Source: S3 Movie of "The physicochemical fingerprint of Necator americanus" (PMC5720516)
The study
The authors work with infective third-stage (L3) larvae of the human hookworm Necator americanus. Each L3 larva is enclosed in a sheath, the retained cuticle of the previous (L2) stage. They look for a controlled way to study larvae leaving the sheath (exsheathment), so that the surfaces of sheath and larva can be compared.

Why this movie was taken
It is one of a set of conditions comparing plain glass with glass coated with poly-L-lysine, a positively charged polymer, at 20°C (room temperature, the state before infection) or 37°C (mimicking contact with a human host). This one is coated glass at 20°C. Axenic larvae, washed in water, lie on the slide and are filmed in a single field by transmitted light on an inverted microscope; there is no stain or fluorescent marker. Objectives of 4x, 10x and 20x were available; the one used here is not stated. No clock or scale bar is printed, and the playback speed relative to real time is not known.

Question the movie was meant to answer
How do ensheathed larvae behave on the coated glass at this temperature, and does behaviour differ between individuals?

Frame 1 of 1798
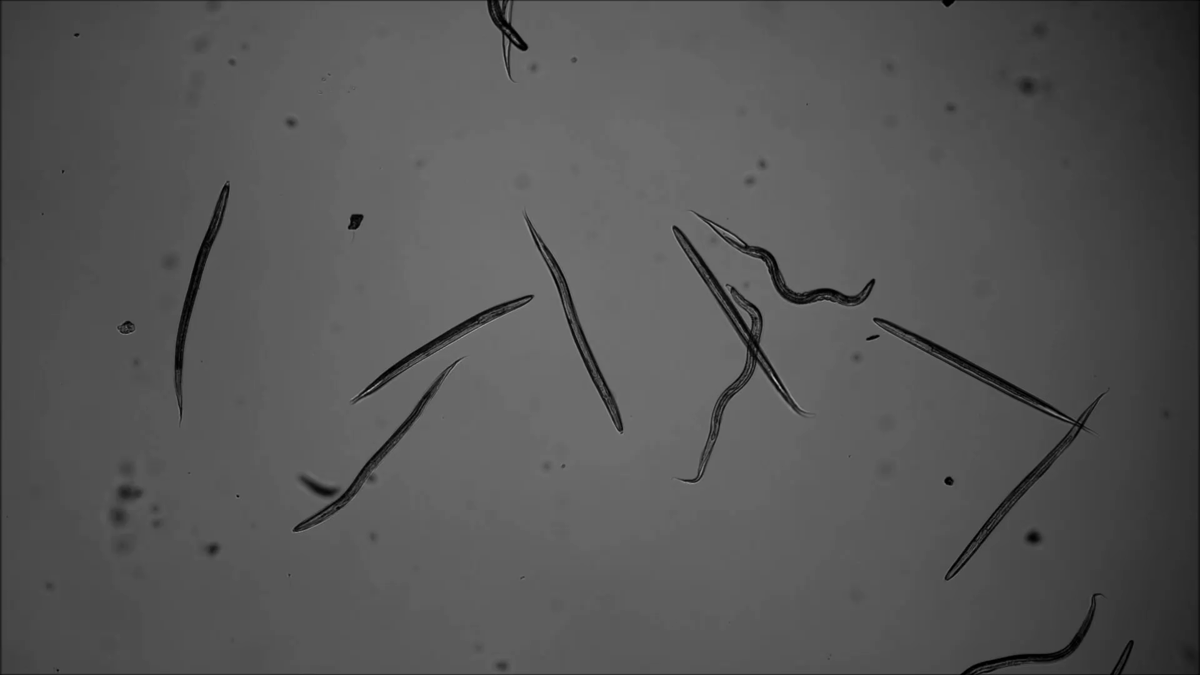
Each worm here is a non-feeding infective L3 larva of *Necator*, a muscular tube sealed inside the shed but retained L2 cuticle. Larvae at this stage are known to live on stored intestinal lipid, which probably contributes to the dense, granular body contents seen here without stain. Their longitudinal muscles pull against a pressurised body cavity and an elastic cuticle, and alternating dorsal and ventral contraction sends bends along the body. The sheath protects the larva in soil but must be shed for infection, and host warmth is one of the known cues. At 20°C that cue is missing, so the experiment tests whether a positively charged surface, which could grip a negatively charged sheath, changes how larvae move or gives them something to pull against.

The larvae still appear ensheathed: beyond the tail of several, the sheath runs on as a clear, empty, pointed sleeve, clearest on one strongly bent larva near the centre. Posture already differs between individuals. Most lie nearly straight, while that larva and a neighbour crossing under or over a straight one hold S-shaped bends typical of undulation. The straight ones may be resting, stuck or dead; one frame cannot separate these, or show whether the bent ones are moving.

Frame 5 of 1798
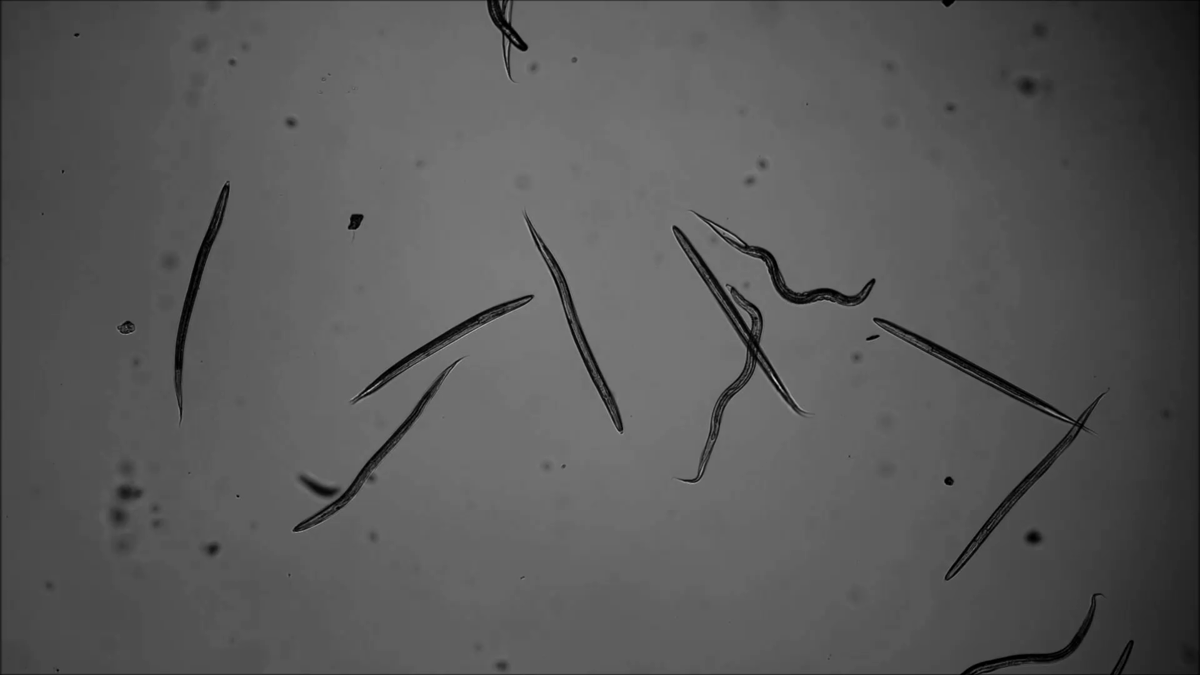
No larva measurably changes posture or position over these four frames. The two S-shaped larvae hold the same bends, the straight ones keep their outlines, and the empty sheath tip beyond the tail of the strongly bent larva is no longer or shorter, so no larva is visibly sliding within its sheath.

With the playback speed unknown, this interval may simply be too short to catch a body wave. It does not show that the worms are paralysed or glued down. A held bend could come from sustained muscle contraction on one side, or from a sheath gripped by the coated glass in the shape it landed in. Later frames can help separate these: a living larva held only by its sheath should still shift or flex inside it, whereas a resting or dead one should not.

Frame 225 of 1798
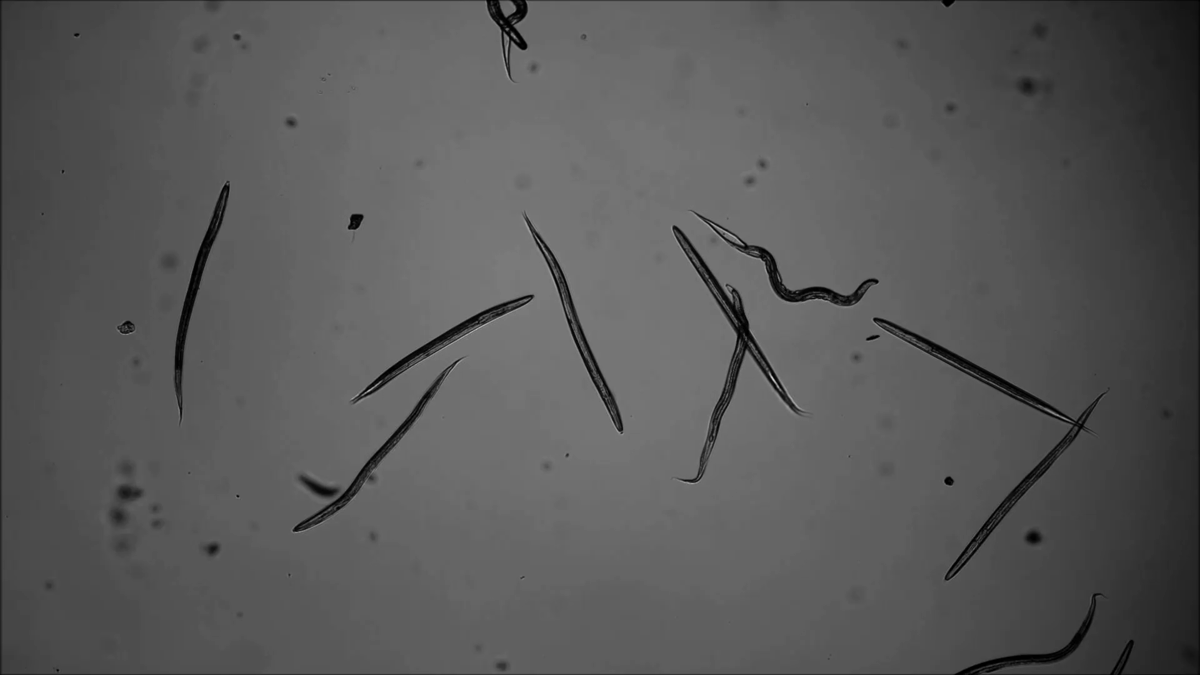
At least four larvae are alive and flexing, while the straight ones stay still, so behaviour differs between individuals on the same coated glass. The larva crossing a straight neighbour holds its bend for most of the interval, then quickly loses it late on, its upper body swinging back across the neighbour. That probably reflects muscle relaxing on the inside of the curve and contracting opposite. Both its ends stay nearly in place, so it flexes without travelling. Since its whole outline shifts there, this bend was not a sheath glued down in its landing shape.

The other S-shaped larva mainly turns its free end, opposite the empty sheath tip, early on and then holds the new posture. Also early, the larva at the upper edge throws its rear body into a loop while its empty sheath tip stays put, and the curved larva cut off by the lower edge slowly eases the bend nearest that edge before falling still. Fixed tips fit local adhesion to poly-L-lysine, but weak, non-propulsive bending would look similar. No larva emerges from its sheath, and the straight ones could still be resting, stuck or dead.

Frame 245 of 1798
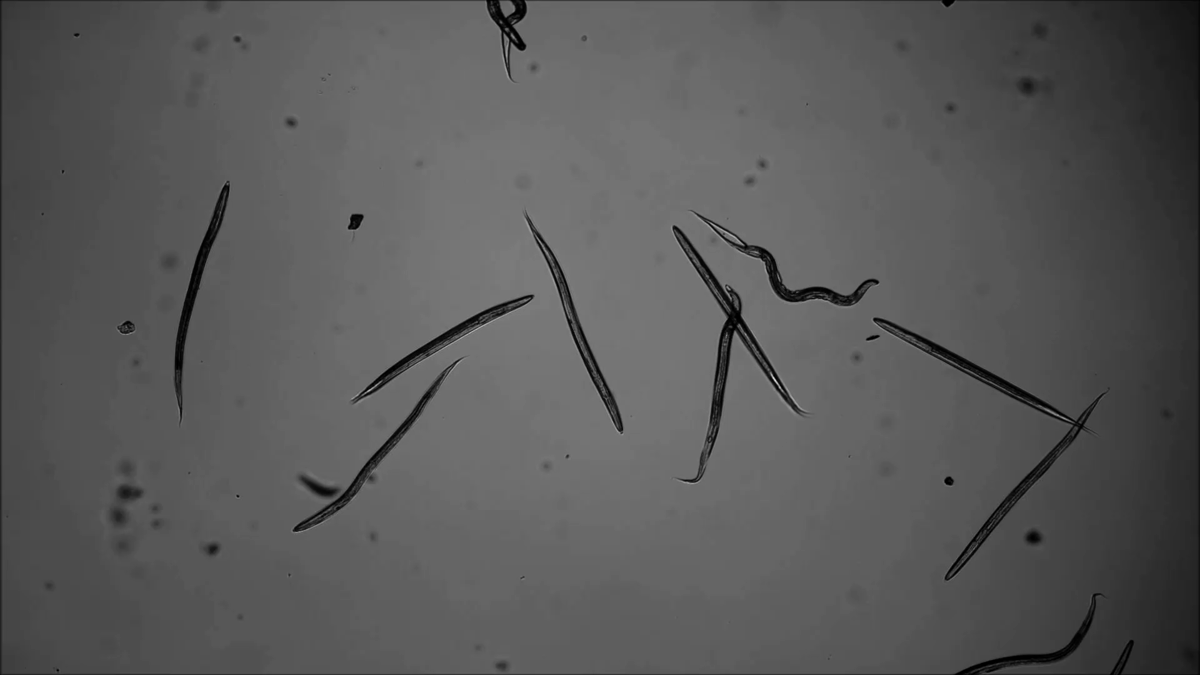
The larva crossing its straight neighbour continues the swing it had begun, and its body now passes through straight into a shallow bow on the opposite side. Its mid-body straightens first, then the part near the crossing keeps moving over the neighbour, leaving a sharper bend close to the upper end. Relaxation alone could let an elastic cuticle and sheath spring back towards straight, so the reversal favours active contraction of the opposing longitudinal muscles, although a sheath with a curved resting shape could contribute.

The hooked, pointed sheath tail and the opposite tip both stay almost fixed, so the larva sweeps its body between two held ends without travelling. Adhesion to poly-L-lysine, or drag from the neighbour it crosses, could hold those ends. Meanwhile the strongly bent larva and the looped one keep their postures, suggesting that activity comes in separate bouts. No larva visibly exsheaths, and the straight ones remain still.

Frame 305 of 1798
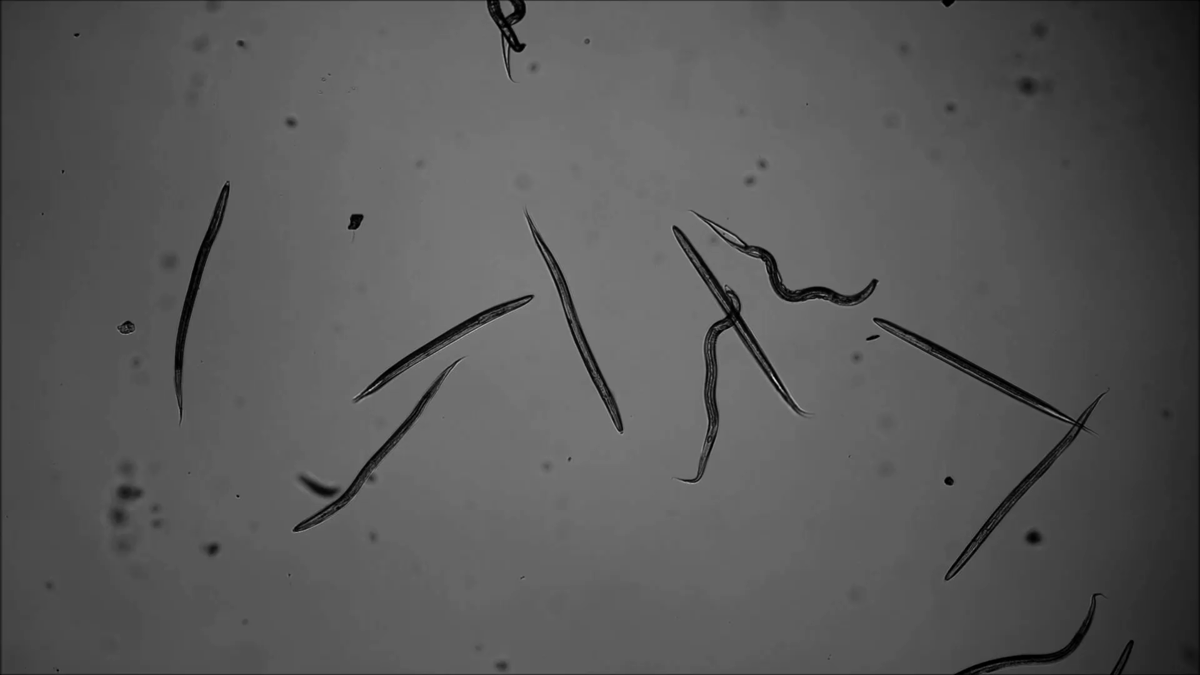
The larva crossing its straight neighbour carries the same swing further: over the first half of the interval its mid-body keeps moving away from the neighbour and a tight bend forms just beside the crossing, after which the shape barely changes. Longitudinal muscle on one side is probably shortening while the opposite side lengthens, and holding so tight a bend suggests sustained contraction more than a sheath recoiling to a gentle resting curve. This is one continuous swing, not a second reversal, so it does not by itself show alternating muscle activity. The hooked sheath tail and the opposite tip still barely move, so the larva is alive and active but gains no ground. Local adhesion or contact with the neighbour could hold those ends.

The strongly bent larva does alternate: the small hook at its free end, presumably the head, straightens and then bends over to the opposite side, while its mid-body curves and empty tail sheath stay put. Recoil alone would stop at one resting shape, so opposing muscles probably act in turn at this end, without a wave travelling along the body. The straight larvae stay still, and no larva visibly leaves its sheath.

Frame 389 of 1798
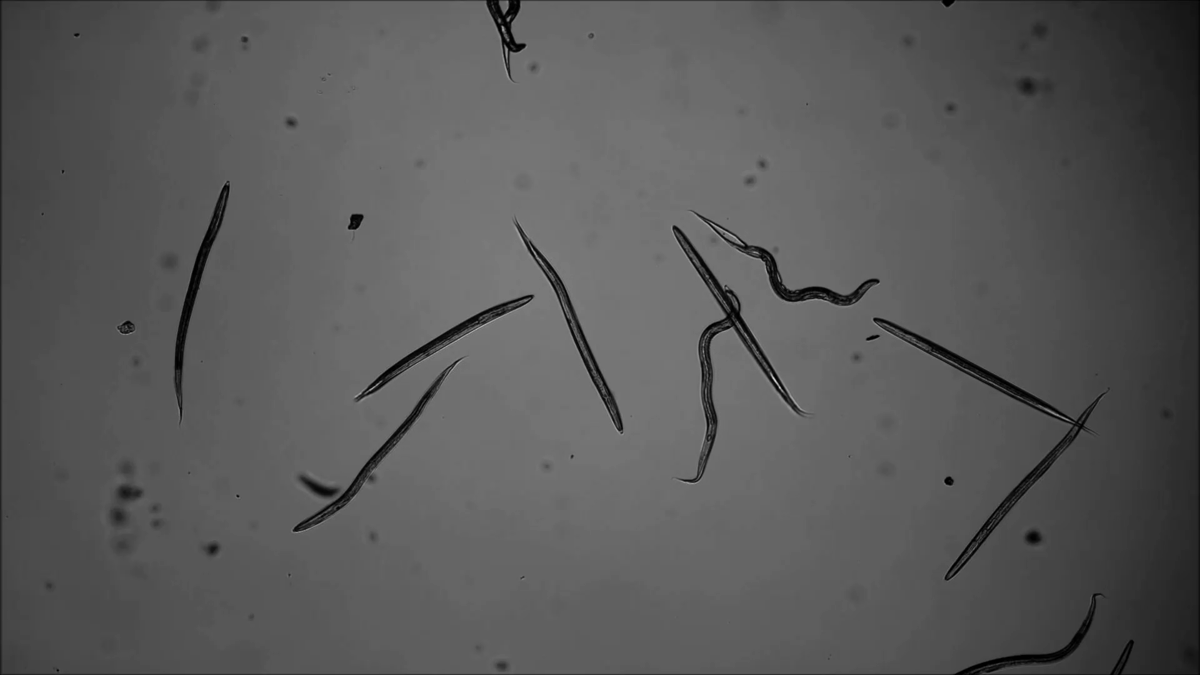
One of the nearly straight larvae, lying between the bowed larva and the crossing pair, proves able to bend, so stillness does not mean it was dead or glued along its length. It hardly moves at first, then with growing speed its tapered end, presumably the tail, swings sideways about a bend roughly a third of the way in from that tail. The blunt, presumably head, end stays put. Longitudinal muscle on one side of the rear body is probably contracting. Its neighbours do not shift with it, which argues against passive drift. This sheath tail is evidently free to move, unlike the fixed tails seen earlier, so any grip by the coated glass varies between larvae or along a body.

The larva crossing its neighbour gradually sharpens the bend beside the crossing, without travelling. The strongly bent larva swings its presumed head back to the side it came from, ending in a slight hook again, so its front end has now flexed one way and then the other while the rest of the body keeps its shape. The other straight larvae remain unresolved, and no larva visibly exsheaths.

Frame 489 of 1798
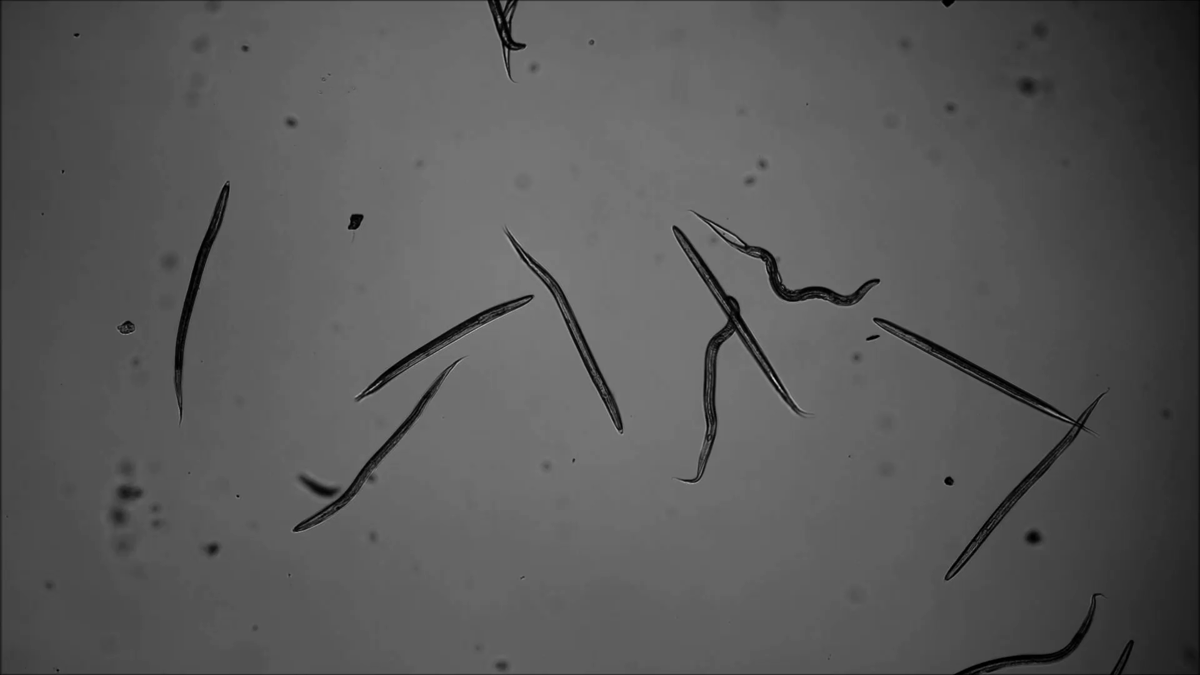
The larva with the kinked rear body keeps bending at the same place, its presumed tail swinging slowly and steadily further from the crossing pair while the blunt sheath end stays put. The kink sharpens but does not move along the body, so this is a local bend rather than a travelling wave. Slow, sustained shortening of longitudinal muscle on the inside of the kink probably drives it, though such a gradual, one-way change could also be elastic recoil. A tiny clear gap also opens at its head tip, as if the larva has drawn back slightly from the front of its sheath.

The larva crossing its neighbour goes on slowly tightening its bend for most of the interval. Only at the very end does it draw in the tip beyond the neighbour and quickly ease the bend, so its mid-body begins to straighten. This end now visibly shifts, which weakens the earlier idea that adhesion fixes it; the hooked sheath tail still stays in place. The larva at the upper edge opens its loop around an unmoving sheath tip. The strongly bent larva changes little, the other straight ones hold still, and no larva visibly exsheaths.

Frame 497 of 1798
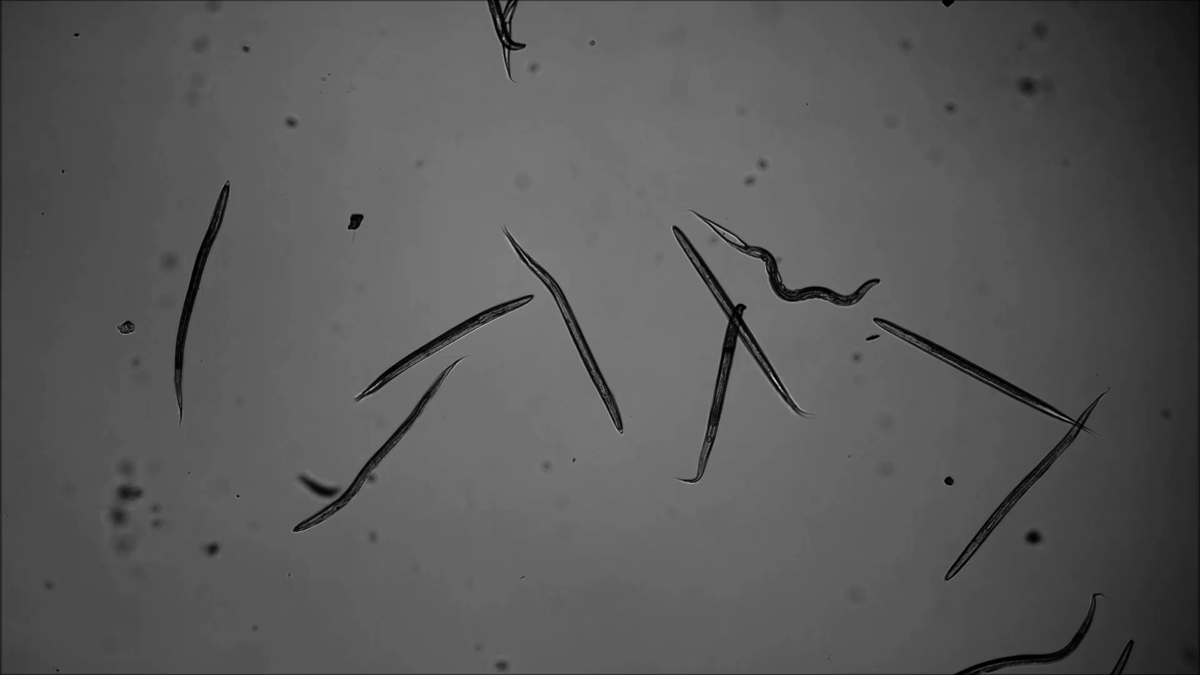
The larva crossing its straight neighbour makes a quick bending movement, fast enough to look like active muscle work rather than slow elastic recoil. Its mid-body, which had been drifting the other way for a long time, swings toward the neighbour and loses the bend beside the crossing, fastest in the first part of this short interval. Longitudinal muscle on the two sides has probably switched roles. The presumed head changes sides too: curled one way at the start, it shortens to a dark stub and ends as a small hook pointing the other way.

Straightening should have pushed the ends apart, yet the head reaches only just beyond the neighbour and the hooked sheath tail hardly moves. The front is therefore probably foreshortened, tilted out of the focal plane as the head flips over. The stretch beside the crossing darkens and shows fine cross-ridges, so sheath wrinkling as the front shortens could contribute; sheaths of Necator larvae also carry transverse striations of their own (PMC4746918). The dark stretch ends abruptly a little over a quarter of the way back from the head, close to where the short pharynx of hookworm larvae meets the intestine (PMC9427283), so that edge is probably anatomy.

The larva still gains no ground and stays ensheathed. The kinked larva continues its slow swing and the others hold their postures, again showing how uneven activity is between individuals.

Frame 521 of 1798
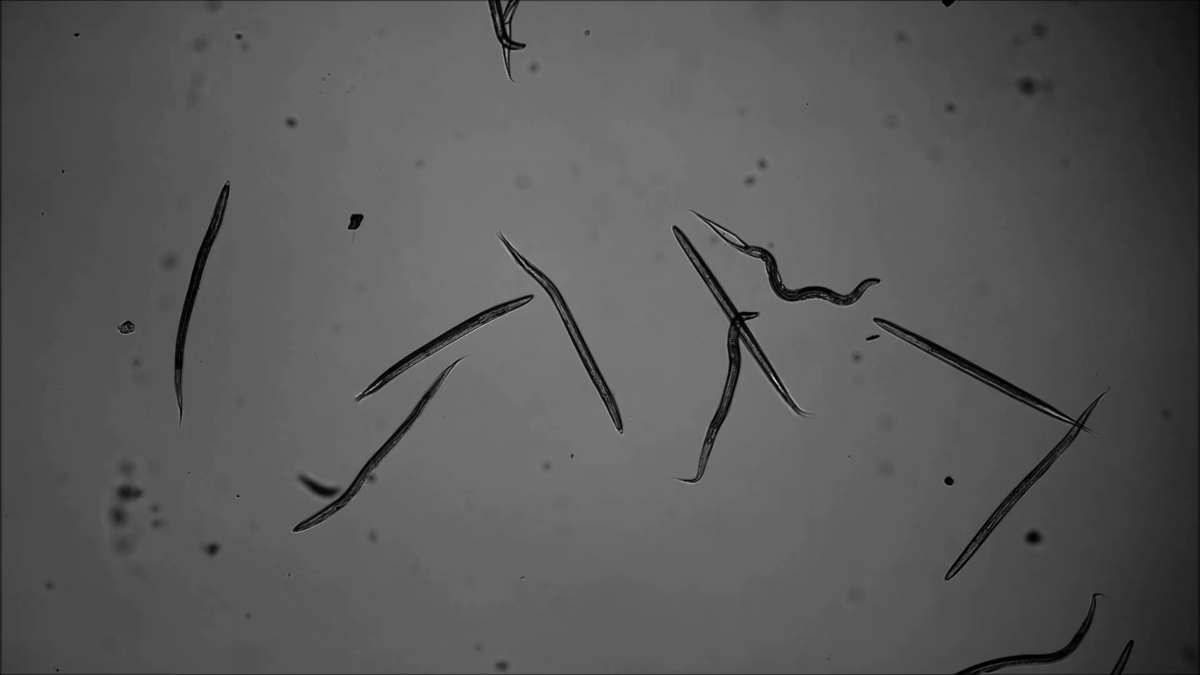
The larva crossing its straight neighbour now extends the front end it had shortened. Its presumed head reaches further past the neighbour, from a stubby hook to a slender tip pointing away at a steep angle. The stretch beside the crossing lightens while its fine cross-ridges remain, and the mid-body takes on a gentle S-bend. The tip lengthens more gradually, then nearly stops. It grows out in place rather than visibly sweeping round, so a tilt or roll back into the focal plane, with the front lengthening again, explains it well. Coordinated longitudinal muscle activity probably drives this, with some elastic recoil. The hooked sheath tail stays put, so the head probes without pulling the body forward.

The kinked larva's presumed tail continues its slow swing away from the crossing pair, with the bend still in one place. The strongly bent larva makes a small, quick flexion of its head early in the interval and then holds it. The others hold still, and none visibly exsheaths.

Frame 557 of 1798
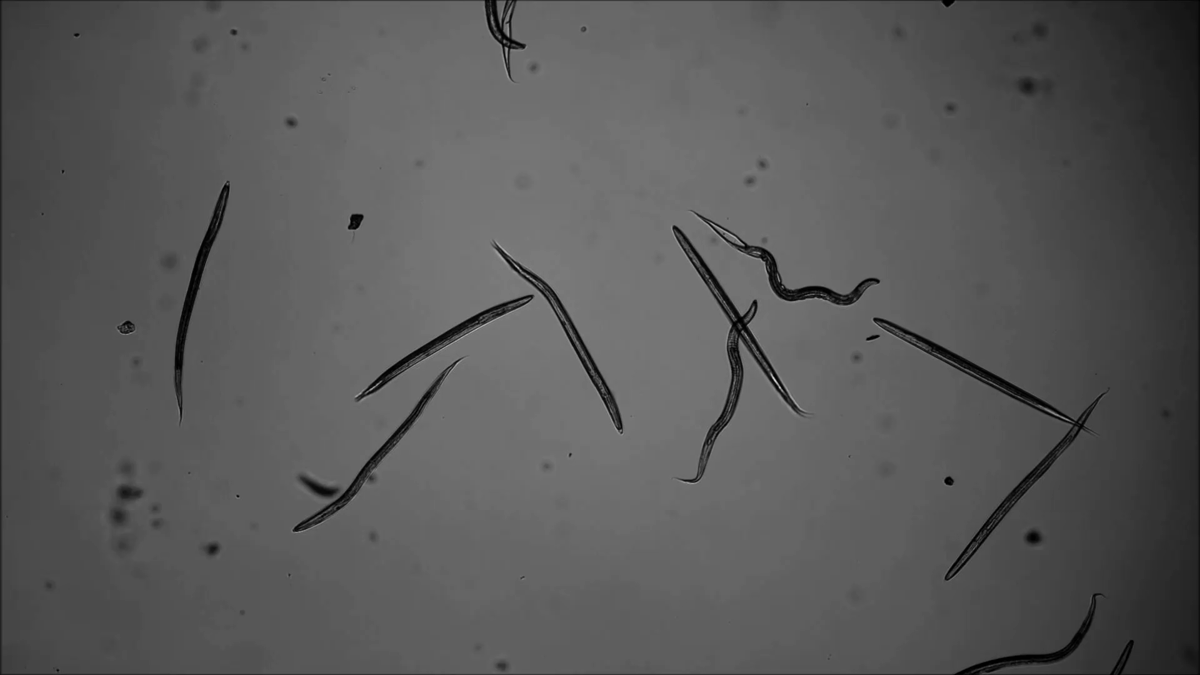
The larva crossing its straight neighbour now sweeps its presumed head sideways. The protruding tip swings steadily from lying almost across the body axis to pointing more nearly in line with it, lengthening a little. In the last interval the tip only grew out in place; this rotation shows real bending, although some tilt may persist. Behind the crossing, its mid-body bows toward the neighbour, deepening the S-bend. Opposite longitudinal muscles are probably shortening in adjacent stretches of the body, as in undulation. The hooked sheath tail stays put and the larva gains no ground, so the bends do not become propulsion.

The kinked larva's presumed tail continues its slow swing away from the crossing pair, sharpening the same fixed kink. The larva at the upper edge bows its body outward while its empty sheath tip barely moves, consistent with flexing around a held sheath end. The strongly bent larva and the other straight ones hold still, and none visibly exsheaths.

